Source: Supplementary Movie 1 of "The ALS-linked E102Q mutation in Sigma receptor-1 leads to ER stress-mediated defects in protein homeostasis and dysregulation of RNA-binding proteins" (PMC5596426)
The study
The authors express normal or E102Q SigR1, an ER chaperone variant reported in juvenile familial ALS, in cultured cells, and study patient-derived lymphoblastoid cells, to ask how the variant affects cells.

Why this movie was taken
It is a FRAP test of vesicular transport between ER and Golgi. Live COS-7 cells carry VSVGts045-GFP (a cargo protein, shown in grey) together with, left to right, empty vector (pcDNA), E102Q_SigR1 or WT_SigR1. The cargo was held in the ER at 42 °C for 8 h, then cells were imaged at 32 °C. A small area (about 3.84 µm across) was bleached with a 405 nm laser; the paper describes it in one place as peripheral ER and in another as the Golgi complex, and it is not marked in the frames shown. Widefield imaging, one frame per second; the printed clock, read as min:s, runs 00:00 to 04:59. Playback is about 15 times real speed. Scale bar 10 µm.

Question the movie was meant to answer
How does the VSVG-GFP signal change over time, within the bleached area and elsewhere, and does this differ among the three conditions?

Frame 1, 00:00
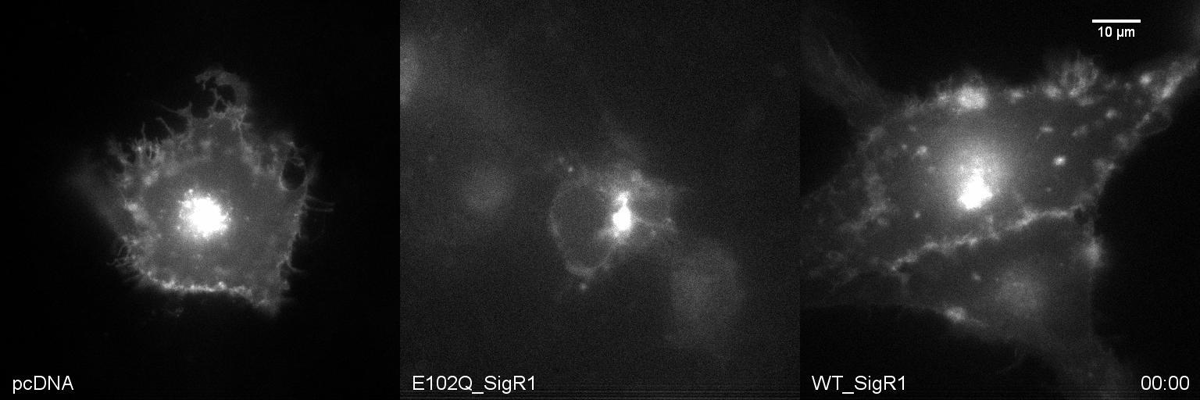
VSVGts045-GFP is a transmembrane viral glycoprotein that misfolds at 42 °C and is retained in the ER. At 32 °C it folds, leaves at ER exit sites in COPII-dependent carriers, passes through the Golgi and reaches the plasma membrane. SigR1 is an ER chaperone, so the E102Q variant could plausibly disturb cargo folding, exit or carrier movement. Bleaching destroys GFP fluorescence locally, and any recovery must come from unbleached cargo moving in, by vesicles or by diffusion within continuous membrane.

The cargo is already well beyond a purely ER-held state. All three cells concentrate it in a compact, probably Golgi, cluster. The pcDNA cell also carries it on its edge and fine protrusions, and the WT_SigR1 cell on its ruffled margins, so some has probably reached the surface, through early release or leaky retention. Scattered puncta in the WT_SigR1 cell could be carriers, endosomes or surface patches. The E102Q_SigR1 cell shows a small cluster beside a faintly outlined rounded region, possibly the nucleus, with little clear peripheral signal; its higher background suggests weaker expression or stretched contrast, so brightness cannot be compared between cells. No bleached area is evident yet, and the saturated clusters could mask modest changes.

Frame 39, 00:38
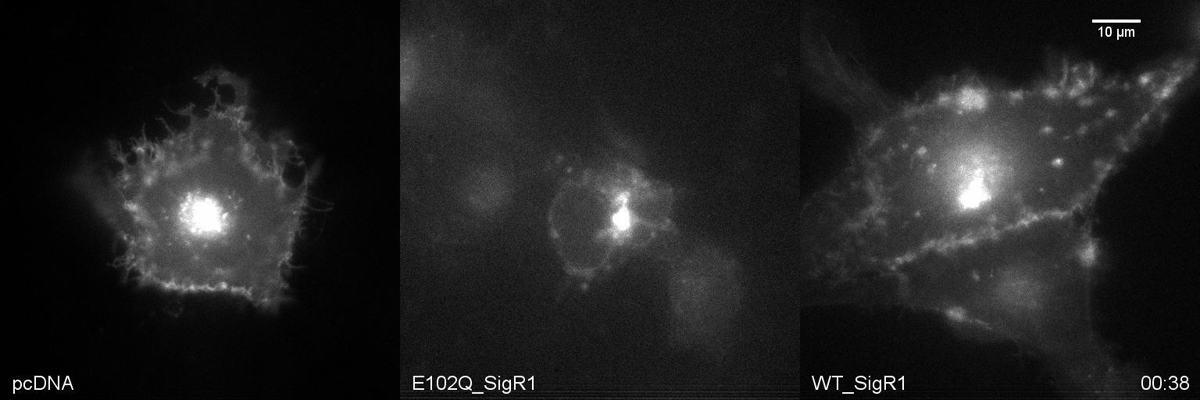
The pcDNA cell keeps remodelling the edge of its cargo-rich cluster; the saturated core loses about a fifth of its area in the first five seconds, then holds steady, so this early dimming is more likely GFP's response to the imaging light than cargo leaving. VSVG-GFP puncta and short bright elements around the rim change arrangement within seconds, and by 00:38 several small puncta lie just outside it. This fits membrane carriers moving to or from the Golgi along microtubules, but their direction cannot be read here, and moving Golgi fragments would look similar.

In the WT_SigR1 cell, the ruffled margin shifts shape, as actin-driven membrane does, whereas most scattered puncta stay near their starting places. In other cells, VSVG carriers travelling from ER to Golgi move at 0.2 to 3 µm per second (PMC4021352), so these are more likely surface patches or slow endosomes. The haze around its cluster fades by a few per cent, perhaps through cargo export, imaging bleaching or focus drift.

The E102Q_SigR1 cell's cluster and rounded outline barely change, but its weak signal could hide small carriers. No distinct bleached area or recovery is evident in any cell, so transport rates cannot yet be compared.

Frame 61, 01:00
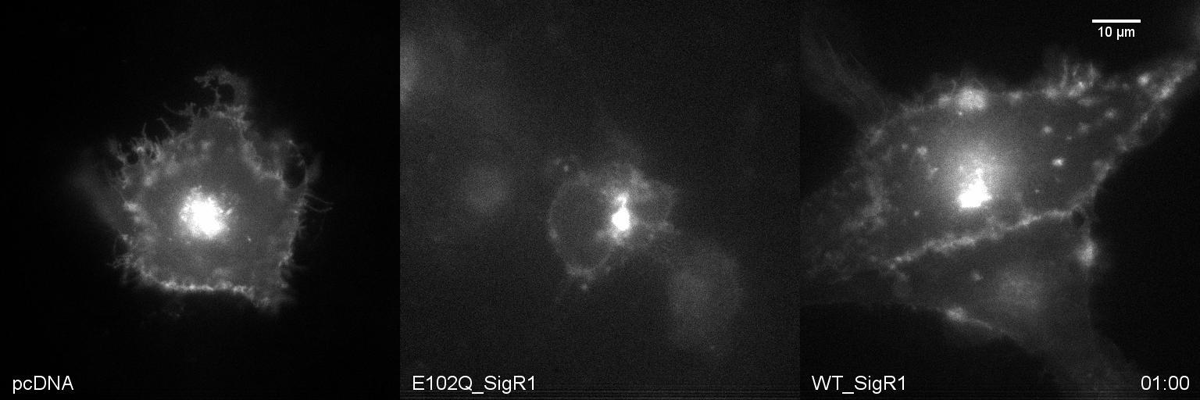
The pcDNA cell's Golgi-like cluster is reshaping its edge rather than visibly emptying. At about 00:45 a thin VSVG-GFP-bearing tubule, roughly 3 µm long, extends from the rim on the side away from the cell's straight, bright margin; it bends, fades, and is reduced to small spots by 01:00. A short rod on the flank lasts longer, changing angle and length. These are probably tubules or mobile Golgi elements, which in other cells are pulled along microtubules and can give rise to carriers, but no detachment can be followed here. Several puncta near the cluster fade or leave, while one farther out hardly moves, so not every punctum is a carrier in transit.

The WT_SigR1 cell keeps most of its puncta in place, again favouring surface patches or slow endosomes; its cluster changes outline slightly. The E102Q_SigR1 cell retains its compact core, while the faint material beside it is weaker by a few per cent, which slight defocus or imaging bleaching could explain.

No cell shows a clear bleached gap or its refilling, and saturation hides the cluster cores, so this interval does not establish a transport difference.

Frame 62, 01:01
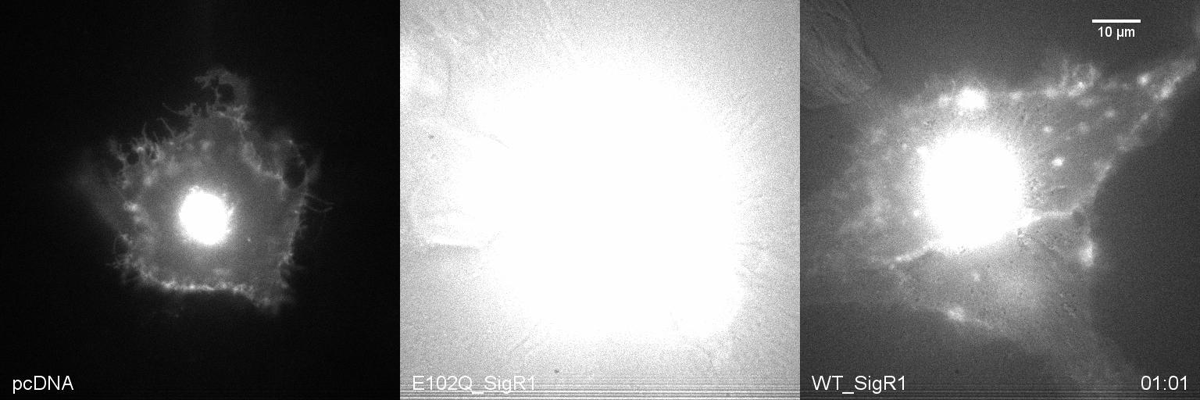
The three cells are now being bleached at their Golgi-like clusters. Within one second a glare appears centred on each cluster, far too fast and too wide for VSVG-GFP to have gathered there, so it is almost certainly 405 nm laser light, scattered and perhaps exciting some fluorescence, not cargo movement. Its position supports the paper's "Golgi complex" description over peripheral ER, although the glare is wider than the bleached spot and hides its exact limits. The E102Q_SigR1 field is swamped, which fits the weak cargo signal and stretched contrast suspected earlier and says nothing about transport.

The pcDNA cell's margin and the WT_SigR1 cell's puncta stay in place, so cargo outside the glare is not visibly rearranged. The first minute now reads as a pre-bleach baseline, so the missing gap and recovery noted earlier were to be expected. Loss of GFP fluorescence cannot be judged until the glare ends; later refilling could then reflect ER-to-Golgi delivery or exchange within connected Golgi membranes.

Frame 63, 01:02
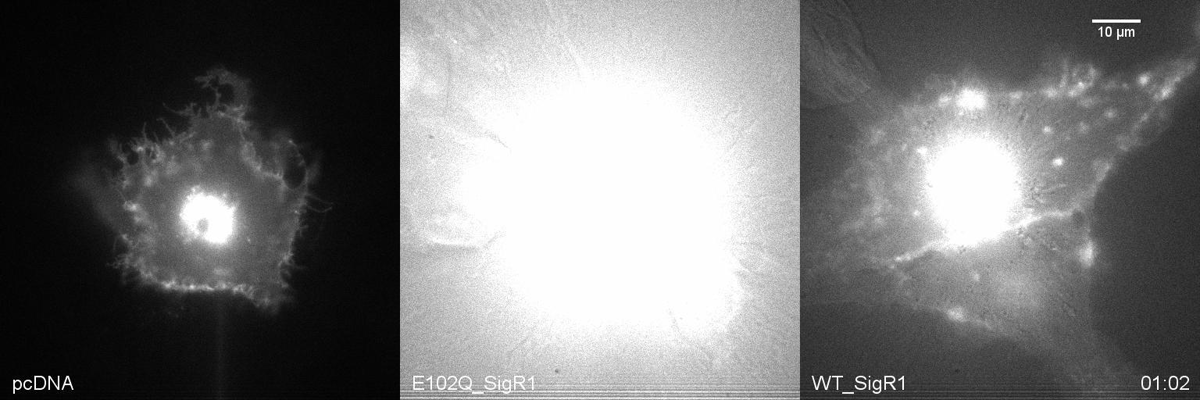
The bleaching light is still on all three Golgi-like clusters, weakened by only about a fifth to a quarter, so VSVG-GFP loss can be glimpsed only in the pcDNA cell. There a small dim gap, roughly 2 by 3 µm, opens within the glare, on one side of the cluster. The cargo protein is presumably still in place but with its GFP destroyed, since transport would not clear so discrete a patch this fast. Its outline is not yet a reliable measure of the bleached spot: it is smaller than the stated 3.84 µm, and light scattered or excited by the laser still covers the rest of the cluster and probably overlies part of the spot.

Unbleached cargo in the same cluster could later refill the spot by spreading through connected Golgi membranes, as well as by incoming carriers. The E102Q_SigR1 and WT_SigR1 clusters remain swamped, so their bleaching cannot be judged. The pcDNA margin and the outlying WT_SigR1 puncta hold their positions, suggesting no immediate wider disturbance.

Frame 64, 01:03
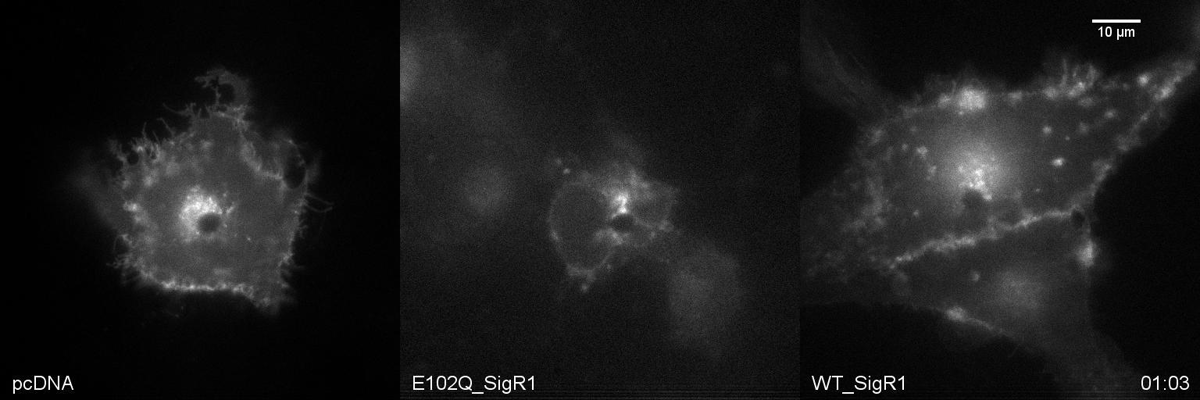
VSVG-GFP has now been bleached at the Golgi-like cluster in all three cells, so each has a starting point for recovery. With the glare gone, the dark spot measures about 4 µm in the pcDNA cell and in the E102Q_SigR1 cell, matching the stated bleach size. The rest of the pcDNA cluster is also dimmer than before and no longer saturated, and its cell body has lost about a sixth of its signal, so scattered laser light probably bleached cargo well beyond the spot.

The spots remove different shares of each cargo pool. The E102Q_SigR1 spot takes about two-thirds of the brightest part of a small cluster, leaving a bright remnant on one side and a fainter arm on the other. The WT_SigR1 spot takes the bright lower lobe, so what remains is a notch at the edge of its cluster; the pcDNA spot takes about a third, off-centre. Early refilling may therefore differ for geometric reasons alone.

The E102Q_SigR1 cell also shows thin outlines around rounded regions, one about 13 by 18 µm, the size of a nucleus. These could be nuclear envelope, which would place some cargo in the ER, but cell edges are possible. The WT_SigR1 cell's outlying puncta have stayed put, and no refilling is evident yet.

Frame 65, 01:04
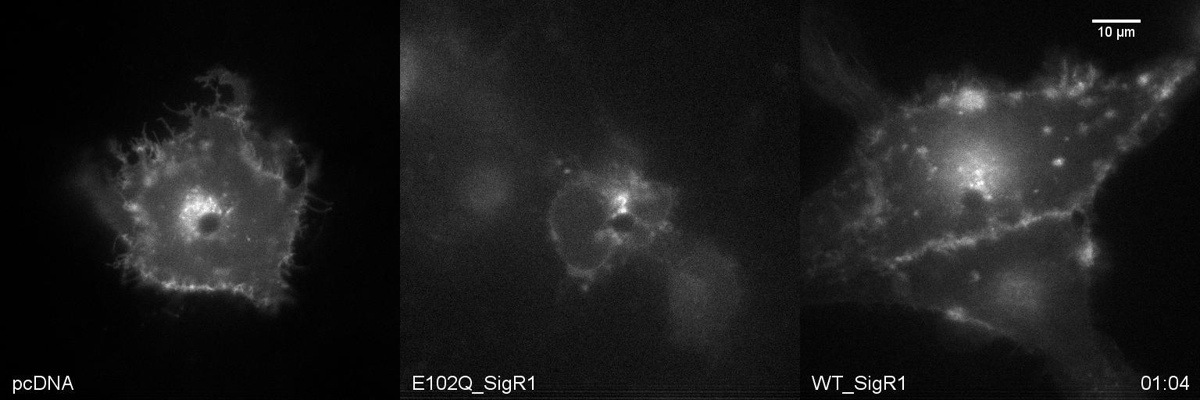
VSVG-GFP has not visibly refilled any of the bleached Golgi-like areas one second on. The pcDNA and E102Q_SigR1 holes keep their size and sharp borders, and the WT_SigR1 hole remains a dim notch at the edge of its cluster. All three fields brighten by a few per cent as imaging settles after the flash, so the tiny rise inside the holes is not recovery. In other cells, VSVG-GFP spreads along the Golgi with half-times of more than a minute (PMC9861033), and delivery by carriers is also gradual, so this brief stability favours neither route and shows no difference among conditions.

Beside the notch, the WT_SigR1 cell's bright elements shift slightly in arrangement and brightness without entering it. They are probably small Golgi elements moving, or slight changes in focus, rather than net cargo delivery. Its scattered puncta and the bright border with its neighbour stay in place, as does the pcDNA margin, so bleaching still causes no obvious wider disturbance. The E102Q_SigR1 cell's thin outlines also persist, but whether they are nuclear envelope remains unresolved.

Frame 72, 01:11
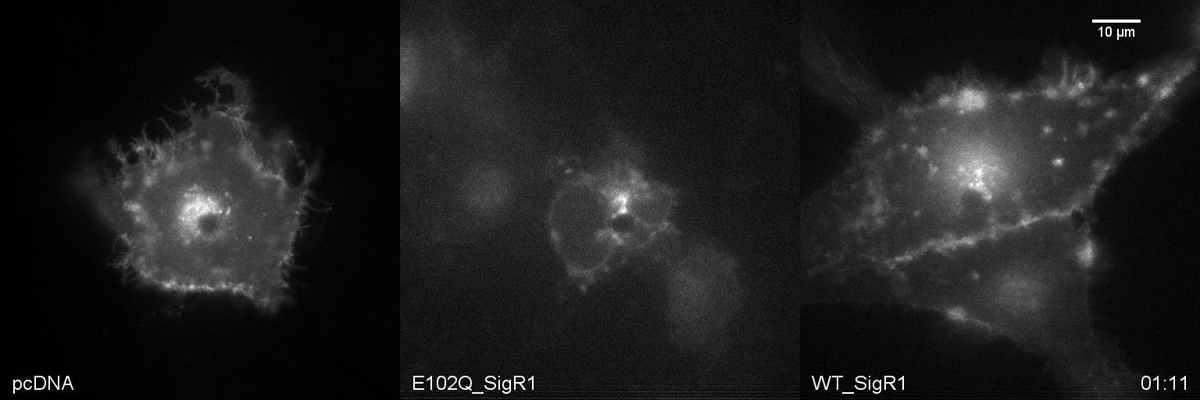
VSVG-GFP has begun to return to two of the bleached Golgi-like areas by eight seconds after the holes became visible. The centre of the pcDNA hole gains about a tenth in brightness and the WT_SigR1 notch slightly less, while their cell bodies stay level; the E102Q_SigR1 hole gains essentially nothing and stays dark beside its bright remnant. The gains are small, and the holes remain plain to see, so cargo does not mix across the spot within seconds. Slow spread through Golgi membranes would behave this way, as would the first few carriers arriving. The pcDNA hole began darker than the cell body, so ER or plasma membrane above and below was probably bleached too, and part of the early gain may not be Golgi delivery.

Beside that hole, a cargo-bearing rod in the pcDNA cell lengthens and shortens within a second or two and briefly resolves into pieces. This resembles tubule movement along microtubules, without a traceable delivery. A nearby punctum stays put, as do most WT_SigR1 puncta. A difference between conditions is only hinted at over so short a time.

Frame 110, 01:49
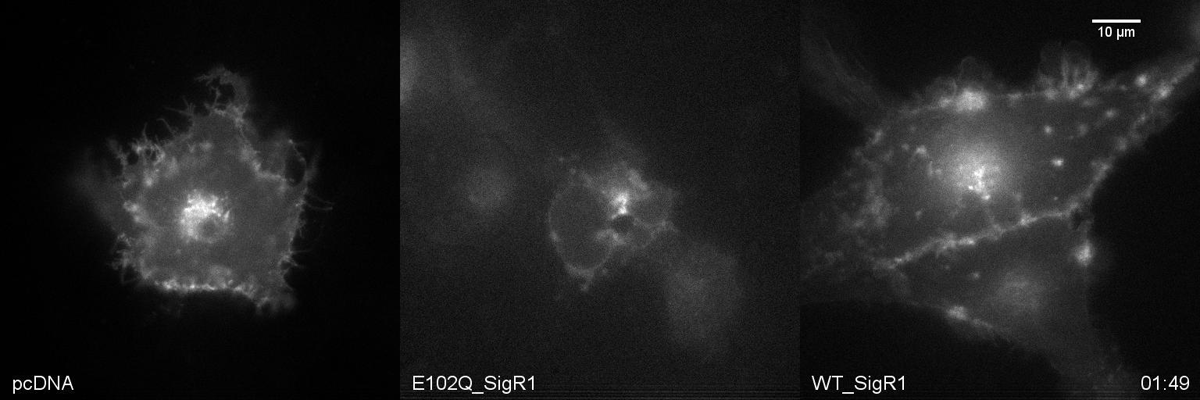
VSVG-GFP is now clearly moving back into the bleached areas of the pcDNA and WT_SigR1 cells. The pcDNA hole gains nearly half again in brightness over these 38 seconds, shrinks and loses its sharp boundary. By 01:49 it is brighter than the cell body though still darker than the cluster, so returning ER or surface signal alone cannot account for it, and Golgi-area membranes have probably regained cargo, apart from haze from the cluster. The gradual filling fits slow exchange with adjoining Golgi membranes, carrier delivery, or both. Cargo-bearing elements on the flank keep extending and rearranging, but none can be followed into the hole.

The WT_SigR1 notch gains about 30 per cent and becomes brighter than the cell body just outside the cluster, so it largely blends in. The E102Q_SigR1 hole gains only about 5 per cent and stays distinctly dark. This would fit slower cargo resupply with the variant. However, these are single cells, and a small neighbouring cargo pool could also make the E102Q_SigR1 hole persist: in other cells VSVG-GFP spreads through the Golgi more slowly when little cargo is in transit (PMC9861033). Most WT_SigR1 puncta still hold their places.

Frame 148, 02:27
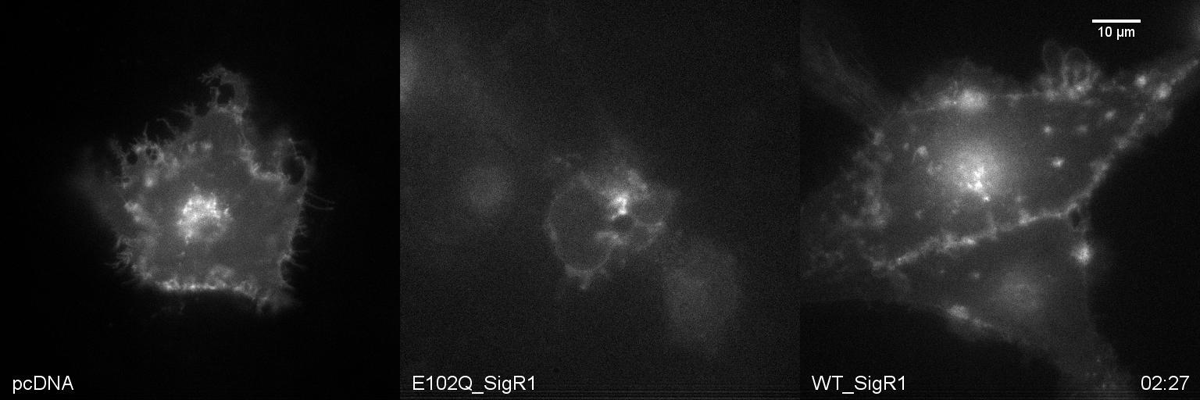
The pcDNA cell continues to refill its bleached Golgi area, slowly and with no sudden step. By 02:27 the hole is a shallow grey patch, well above the brightness of the surrounding cell body, and its outer side carries a faint, beaded rim of VSVG-GFP, so Golgi membranes there have probably regained fluorescent cargo. The rise over these 38 seconds is about an eighth, much less than in the previous 38, so refilling is already slowing. Meanwhile, the unbleached part dims by about 5 per cent and becomes slightly more granular. Cargo shared from this part into the bleached part would explain both changes, but export, imaging bleaching or focus drift could also dim it, and ER-derived carriers may contribute unseen.

The WT_SigR1 notch can no longer be picked out by eye, yet its signal still climbs by just under a tenth, slowing much as the pcDNA spot does. The E102Q_SigR1 hole stays dark and well bounded about 85 seconds after bleaching, gaining only a few per cent. This strengthens the apparent delay, although its small neighbouring pool remains an alternative explanation. The WT_SigR1 cell's ruffles keep changing shape while most puncta stay put.

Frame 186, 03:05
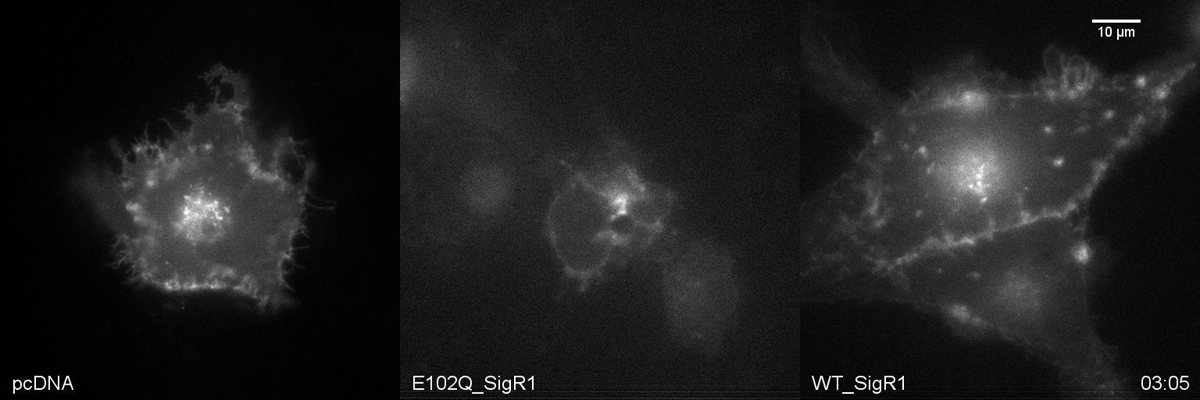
The pcDNA cell's Golgi area is still exchanging cargo, but its refilling has slowed further. The bleached patch remains a shallow grey area with a faint VSVG-GFP rim and gains less than a tenth over these 38 seconds, while bright rods and grains stand out more on the neighbouring unbleached part. A slowing like this would be expected as the fluorescent pool next to the spot evens out or runs down, though imaging bleaching would flatten recovery too. The WT_SigR1 spot is likewise almost level.

The E102Q_SigR1 hole stays dark two minutes after bleaching, gaining only about 5 per cent, while its bright remnant keeps its brightness. Cargo is therefore neither visibly draining from the remnant nor accumulating in the hole, as if the two exchange poorly. Poor membrane connection or too little Golgi membrane left within the hole could explain this, as could a variant-related transport defect.

In the WT_SigR1 cell, small Golgi-like elements regroup slowly, one standing apart at the cluster's lower edge, within slowly fading haze. Most outlying puncta remain anchored, so long-range carrier traffic is still not evident.

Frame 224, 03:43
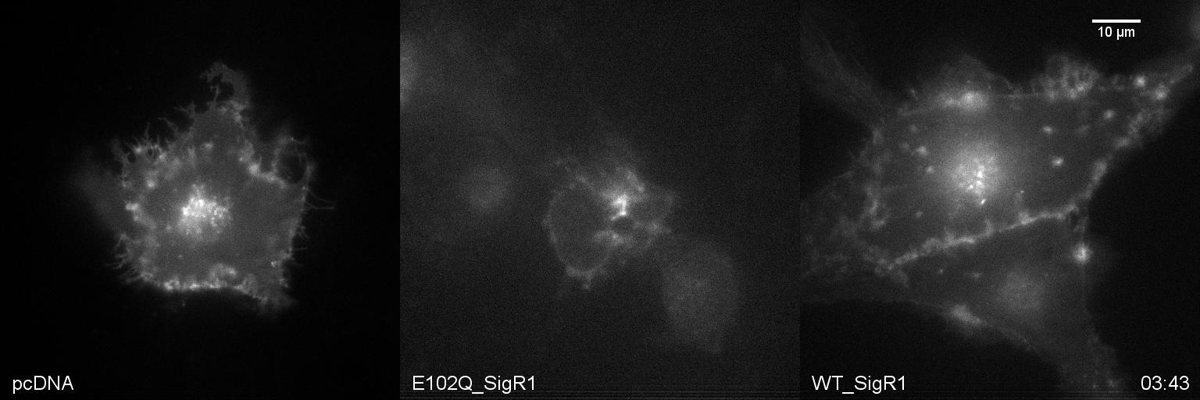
The pcDNA cell's Golgi cluster keeps exchanging and reorganising its cargo. The shallow bleached patch blends into grainy VSVG-GFP-bearing membrane and is hard to pick out by 03:43, while the bright rods on its rim break into smaller grains and the brightest material gathers on the unbleached side. Moving Golgi elements, as well as cargo exchange, probably help erase the boundary, so this late blending is not a pure measure of ER-to-Golgi delivery.

At the same cell's straight margin, a bright double punctum forms at the inner tip of a ruffled fold at about 03:07, separates from it by about 03:15, and drifts roughly 6 µm over the next half minute. Its birth at folded surface membrane makes an endosome, perhaps a small macropinosome, the best reading, so this is probably cargo taken back from the surface rather than Golgi output. Its speed, about 0.2 µm per second, lies at the slow end of that reported for ER-to-Golgi carriers (0.2 to 3 µm per second, PMC4021352).

The E102Q_SigR1 hole stays dark beside a still-bright remnant, so resupply remains poor over 160 seconds after bleaching. The WT_SigR1 cluster shuffles its small elements, including a bright one at the edge of its former notch, while most outlying puncta hold their places.

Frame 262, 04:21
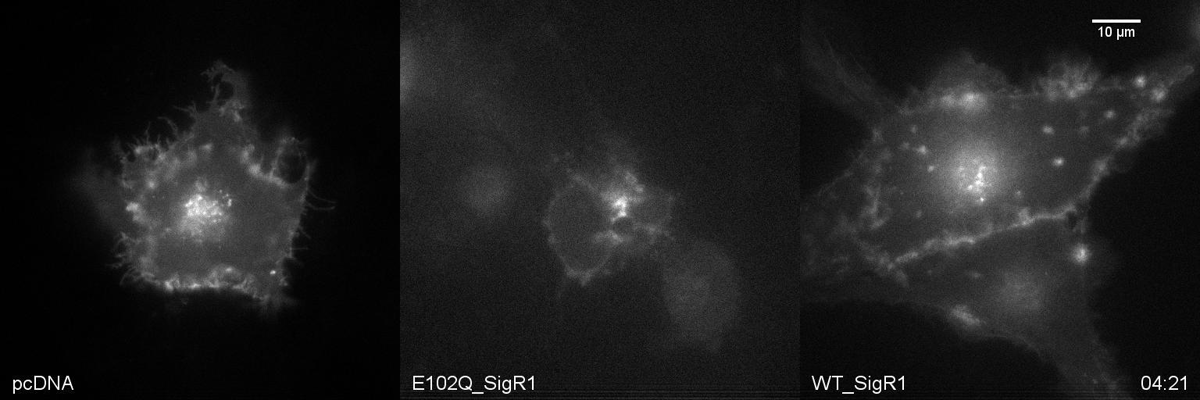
The pcDNA cell's Golgi cluster is now mainly rearranging, with little further net refilling. No distinct bleached patch remains over these 38 seconds, and the former spot's brightness is level. A few VSVG-GFP-bearing grains on its flank separate from the main mass and shift about a micrometre outward, while the rest stays as bright grains above a smoother haze. This looks more like Golgi elements moving than a burst of carriers leaving.

The double punctum near that cell's margin merges into one compact spot and moves only about 2 µm, around 0.05 µm per second. That slowing and compaction support an endosome over a Golgi carrier in transit.

The E102Q_SigR1 hole can still be seen about 200 seconds after bleaching, but it is slowly greying, by about a tenth in this interval, its fastest gain so far. The bright remnant's edge also creeps a fraction of a micrometre into it as the cell shifts, so late cargo arrival and membrane movement both probably contribute. Geometry and weak signal still limit comparison. The WT_SigR1 cluster again regroups its small elements, while most outlying puncta stay put.

